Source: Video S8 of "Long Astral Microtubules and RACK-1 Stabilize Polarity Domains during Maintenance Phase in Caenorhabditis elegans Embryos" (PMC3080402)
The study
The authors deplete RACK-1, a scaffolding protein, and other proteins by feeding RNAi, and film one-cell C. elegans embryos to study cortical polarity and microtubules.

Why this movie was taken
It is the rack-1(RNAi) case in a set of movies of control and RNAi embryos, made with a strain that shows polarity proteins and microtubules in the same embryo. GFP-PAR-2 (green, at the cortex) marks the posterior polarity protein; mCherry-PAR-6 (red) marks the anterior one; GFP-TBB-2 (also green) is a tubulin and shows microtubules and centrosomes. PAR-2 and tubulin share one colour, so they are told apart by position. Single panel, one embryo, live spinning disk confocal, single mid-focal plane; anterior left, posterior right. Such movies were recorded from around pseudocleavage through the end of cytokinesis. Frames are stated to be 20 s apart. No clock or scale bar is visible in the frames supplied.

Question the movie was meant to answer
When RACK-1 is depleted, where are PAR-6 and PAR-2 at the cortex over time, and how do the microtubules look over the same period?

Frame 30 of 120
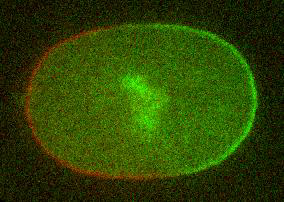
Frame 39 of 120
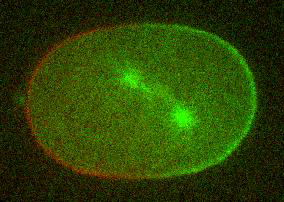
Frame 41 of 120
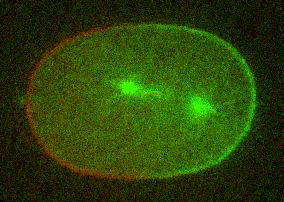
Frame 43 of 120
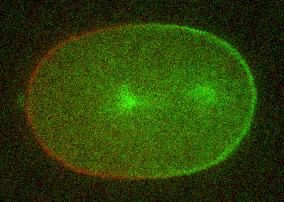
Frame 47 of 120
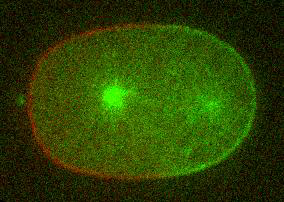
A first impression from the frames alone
Alignment comes late and is driven mainly by one pole. Seen: the poles stay nearly transverse while tubulin fills the nuclear region. Between frames 35 and 41 the lower pole is drawn posteriorly, while the upper one hardly moves lengthwise. Established: wild-type complexes usually align around envelope breakdown, and partial loss of dynein-dependent pulling can delay this. Inference: weak astral contact may prevent prophase rotation, with stronger late-metaphase pulling on one aster rescuing it. A rescue that needs no separate rotation step would be informative, but this is one embryo.

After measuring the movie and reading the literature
Sideways spindle swings into line very late
In the single filmed worm embryo lacking RACK-1, the cell-division spindle forms crosswise and swings onto the long axis only about five minutes after the nuclear envelope breaks down; one dynactin-depleted embryo from the same paper also aligns late, so the behaviour is not peculiar to RACK-1 and its cause is untested.

This rests on one rack-1(RNAi) embryo; no second embryo, depth stack, chromosome marker or force test is available, so cause and mechanism are untested.

In a normal worm zygote the two centrosomes turn a quarter circle before the nuclear envelope breaks down, so the spindle forms along the long axis. In the rack-1(RNAi) embryo of Video S8 (1 of 1) this does not happen in time. The poles stay 67-90 degrees off axis from frame 10 to frame 37, well past breakdown at about frame 23, then swing from 62 to 5 degrees in frames 38-43. Position noise is about 2 pixels, with no repeated or saturated frames.

Among four comparable movies, three (control, zen-4, rab-11) are nearly aligned at breakdown, and one, dnc-2 (dynactin), aligns late: 79 degrees at frame 50, 6 at frame 64. The match is imperfect: dnc-2 starts off-centre, turns more slowly, and turns mostly before its spindle lengthens.

'One pole' is geometrically right but not special. The lower pole moves 43 pixels backward and the upper 12 forward, while both cross the embryo by similar amounts (20 and 16). Ordinary control elongation is also posterior-dominated (28 versus 6), and in dnc-2 the other pole moves most.

Weak astral contact is not supported by these comparisons. The paper reports normal mean aster length for dnc-2, which is late here, and short asters for rab-11, which is not; single embryos cannot settle it. Depth tilt may contribute, since the projected spindle is short, bent and lengthens with the swing. Two rulers for anaphase onset disagree (frame 38 versus 41-42), so the swing is late metaphase or early anaphase; it ends about ten frames before visible furrowing.

Figures 4 and 5, the ones showing this experiment, were viewed. Fig. 4E shows crosswise poles and Fig. 4F aligned ones; the passages read do not mention rack-1 spindle orientation. The nearest opened paper, PMC5552355, already describes failed rotation with recovery before anaphase in dynactin mutants. What remains new is one rack-1 instance, perhaps later. Two older papers on RACK-1 and RAB-11 were not found.

A side lead: the polarity boundary seems to straighten before the spindle aligns by two of three measures; PAR-6 alone stays tilted about 20 degrees, and no valid control measurement was obtained.

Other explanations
1. Depth tilt. For: shorter projected length, flickering poles, length rising with the swing. Against: both poles visible at a steep projected angle for about 28 frames; tilt alone does not turn an AP-aligned spindle crosswise. About 10% as main explanation, about 40% as contributor. Untested without z-stacks. 2. Embryo variability or mounting, unrelated to RACK-1. For: n=1, one control. Against: 3 of 4 comparable movies align by about NEBD, and the exception has a known rotation defect. About 20%. 3. Skewed PAR domain misdirecting pulling. For: boundary tilt peaks near NEBD (28 deg, frame 24), and PAR-6 alone remains about 20 deg through the swing. Against: combined and PAR-2 measures have largely straightened by frame 36 while the poles are at 69 deg. About 15%. 4. Ring-driven rotation. Against: ends about 10 frames before visible ingression. Under 3%. 5. Splice, drift or tracker artefact: under 2%.

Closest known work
Nearest opened: PMC5552355 (keyword passages). Same: p150/dnc-1 mutants fail prophase rotation, orientation recovers after NEBD, and posterior pulling stays robust; gpr-1/2(RNAi) also impairs rotation. Differs: there the spindle is largely aligned by anaphase onset; here alignment is at or after late metaphase, in rack-1(RNAi). Left as new: only the rack-1 instance and its apparent lateness, in one embryo. PMC13712525 (opened, keyword passages): C. inopinata shows limited rotation (initial spindle angle 54 versus 9 deg in C. elegans); late rescue not in the passages read. Source PMC3080402 (opened): dnc-2 failed rotation stated; rack-1 only visible in Fig. 4E. PMC11194556 (abstract only): ring-driven whole-cell rotation, a different mechanism. Zhang 2008 (RAB-11 spindle alignment) and Ai 2009 (RACK-1/dynactin) are recalled, not opened; searches did not return them, so prior description of rack-1 spindle orientation is unchecked.

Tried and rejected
Spliced frames and saturation: excluded as a cause in the main movie. Special one-pole drive: not specific, by comparison with control and dnc-2 displacements, though the control rotation comparison is confounded by centring. Short asters as necessary or sufficient: not supported by dnc-2 and rab-11, one embryo each, using the paper's group lengths. Ring-driven rotation: wrong timing. PAR boundary repeated with three measures: they disagree, and the control and dnc-2 calls are unusable. Projected length as a tilt gauge: inconclusive because the spindle is bent. Anaphase onset: two rulers disagree (frame 38 versus 41-42).

